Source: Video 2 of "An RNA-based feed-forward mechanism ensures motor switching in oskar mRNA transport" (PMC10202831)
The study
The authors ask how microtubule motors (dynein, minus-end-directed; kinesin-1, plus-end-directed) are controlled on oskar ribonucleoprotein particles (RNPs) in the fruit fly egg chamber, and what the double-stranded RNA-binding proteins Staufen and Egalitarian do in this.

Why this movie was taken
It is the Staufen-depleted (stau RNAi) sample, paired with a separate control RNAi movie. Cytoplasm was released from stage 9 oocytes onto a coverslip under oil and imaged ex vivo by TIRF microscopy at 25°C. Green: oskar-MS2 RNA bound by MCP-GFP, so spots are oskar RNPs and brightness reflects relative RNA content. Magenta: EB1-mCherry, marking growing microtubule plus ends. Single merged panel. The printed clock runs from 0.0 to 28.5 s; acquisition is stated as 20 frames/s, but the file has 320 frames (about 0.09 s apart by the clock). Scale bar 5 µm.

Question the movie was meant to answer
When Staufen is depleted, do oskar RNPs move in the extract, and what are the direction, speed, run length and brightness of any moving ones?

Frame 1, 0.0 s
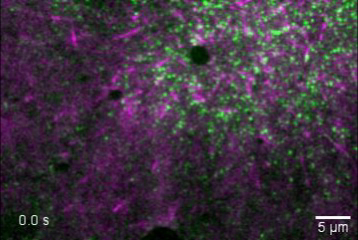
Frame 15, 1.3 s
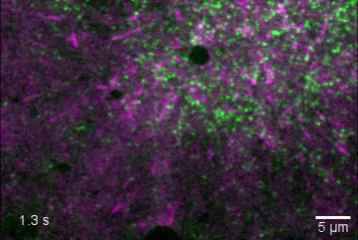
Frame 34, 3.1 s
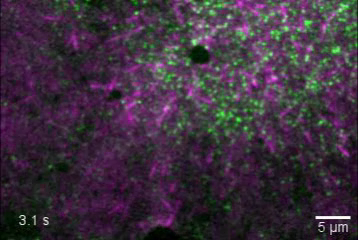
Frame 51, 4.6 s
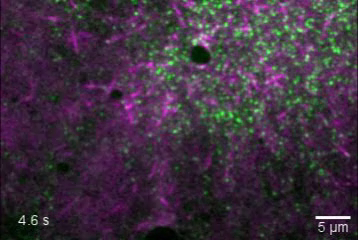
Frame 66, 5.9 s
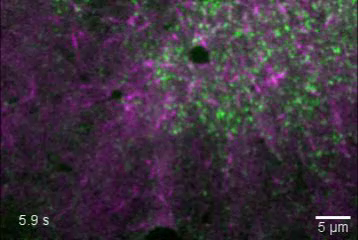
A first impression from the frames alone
One fixed site repeatedly gathers bright oskar RNPs. Seen: the sampled frames show a bright RNP group at nearly the same place, within about half a micrometre to one micrometre, at 0-2.5, 5-12, 16.5-24 and 27-28.5 s. It loosens in between, most clearly around 13-16 s. The notes describe the loss at 12.3 s and the groups at 16-18 s and after 26 s without recognising a shared address. Inference: a persistent anchor, such as a minus-end focus, a microtubule crossing or a condensate, may bind, release and rebind RNPs; a chance density peak would be expected to wander. If it is a minus-end focus, active dynein without Staufen could feed it. A glass defect or a locally deeper TIRF field would also keep one position.

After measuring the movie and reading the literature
A stationary RNA particle with a flickering neighbour
The spot that seemed to gather, lose and regather RNA particles is one bright RNA spot that stays still for the whole recording, beside a fainter one that appears three times; still particles and flickering neighbours are also found in the one control extract movie.

The cause cannot be settled from this file: there is no dye image, tubulin label, minus-end marker or raw data. What can be settled is what the spot does.

In oocyte extract most oskar RNPs do not run; they sit at or near the glass while a minority move along microtubules. The reported address is real. Its disc is the brightest in the RNP zone and stays at or above the 99.5th percentile in 29 of 29 one-second bins, far above freely shifting RNPs (91 against a null maximum of 18.6). It is not a chance density peak.

The cycle of gathering and loss is mostly wrong. The kymograph shows an unbroken line for 28.5 s. Of 54 peaks that persist in over 99% of frames, this core is the steadiest in position (21 nm jitter) and in brightness (CV 0.07), without net growth. A site that emptied and refilled should not look like this. The group looks looser at 13-16 s because a second spot 0.6 µm away disappears. That spot is on at 4.6-12.6, 16.5-22.4 and 26.9-28.6 s, close to the reader's list.

Is such a neighbour special? In this movie 27 of 93 stationary peaks have one, as do 126 of 400 random points (p = 0.71). In the control it is 11 of 58 against 46 of 400, the other direction but not significant (p = 0.13). Under the strictest thresholds the site is one of 4 clusters here, against 8 in the control. It is therefore in the upper tail, but not unique, and not seen to depend on Staufen. With one movie per condition I claim no more than these two movies.

Focus, drift, saturation and repeated frames do not explain it. The red signal is raised at the site, but as much as at other persistent peaks (1.37 against a median of 1.33), and the control shares no fixed pattern. Binding to glass or to cytoplasmic matrix is inferred. The neighbour may be one tethered RNP moving through the TIRF field: its excess returns to the same pixel in 2 of 3 episodes. Successive RNPs are not excluded. A minus-end focus has no support here.

The source paper's Fig. 1 plots only moving RNPs, and its Results on this assay do not mention stationary sites. An earlier paper with the same assay says most oskar particles are stationary at any moment. That is the solid part, and it is known. What is left is a three-episode flicker beside one still RNP, a weak lead that needs raw data, labelled tubulin and a minus-end marker.

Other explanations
1. Reusable docking place or stable microtubule crossing (about 10%). For: 3 episodes; episodes 1 and 2 both end within about 0.3 s. Against: core never empties; no excess beside static peaks in V2 (27 of 93 against 126 of 400); slot green does not follow EB1 (r = -0.13). EB1 marks growing ends only, so a stable crossing is untested.
2. Minus-end focus fed by dynein without Staufen (about 2%). For: the paper's longer, faster minus-end runs. Against: no converging EB1 pattern in the mean red image (by eye only), no net accumulation at the core (+4%), equal or more such slots in the control. Not tested with a marker.
3. Condensate growing and shrinking (about 1-2%). Against: steady core and separately visible neighbour.
4. Illumination hot spot (about 1%). For: red at the site is 1.37 times its surroundings. Against: that is typical of the 54 persistent peaks (median 1.33, rank 35) and of V1 (1.89), so it fits colour leakage or compression; V1 shares no fixed pattern. No dye image. A sticky glass point belongs to the favoured reading.
5. Chance density peak of mobile RNPs: rejected.
6. Focus: real dip at 5.5-7 s, when the slot was on.

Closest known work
Nearest: PMC5286366 (opened, passages). Same extract assay; states that 'at any given moment most oskar particles are stationary' and that about 15% of non-motile particles carry Khc. Same: stationary RNPs dominate. Left over: three on-off episodes of a neighbour at one place, which it does not treat in the passages read.
PMC2585615 (opened, passages): in vivo, only some oskar RNPs make fast directed runs, with fewer in stau mutants; others drift or undergo Brownian motion.
PMC9042795 (opened, passages): two touching oskar granules did not fuse over 4 min in vivo; here two spots rest side by side in extract.
PMC3823658 (opened, abstract passage only): most oskar particles non-motile in khc nulls.
PMC10948360 (opened, passages): static particles explained in in vitro kymographs; no recurring site found.
Five searches that touched this topic gave no paper on a recurrent oskar docking site in extract.

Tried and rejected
Mean and SD maps, drift, duplicates; focus trace; kymographs and montage; shifted-block null and V1 comparison. Local-maximum neighbour counting is discarded: it missed the visible neighbour, so failed its positive control (it gave fewer neighbours at static peaks, 0.88 against 1.32, and one episode at the site). The per-pixel threshold test found the visible case, but its loose cluster count (100) is inflated by pixel jitter and its fixed thresholds are unfair to the dimmer V1; a check uses scaled, stricter ones. Static red/green correlation (0.33 V2, 0.48 V1) fits merged-colour leakage and is not used as evidence. Difference montages showed no clear lateral arrival route. A refilled-site test (position and intensity steadiness) came out against refilling of the core.

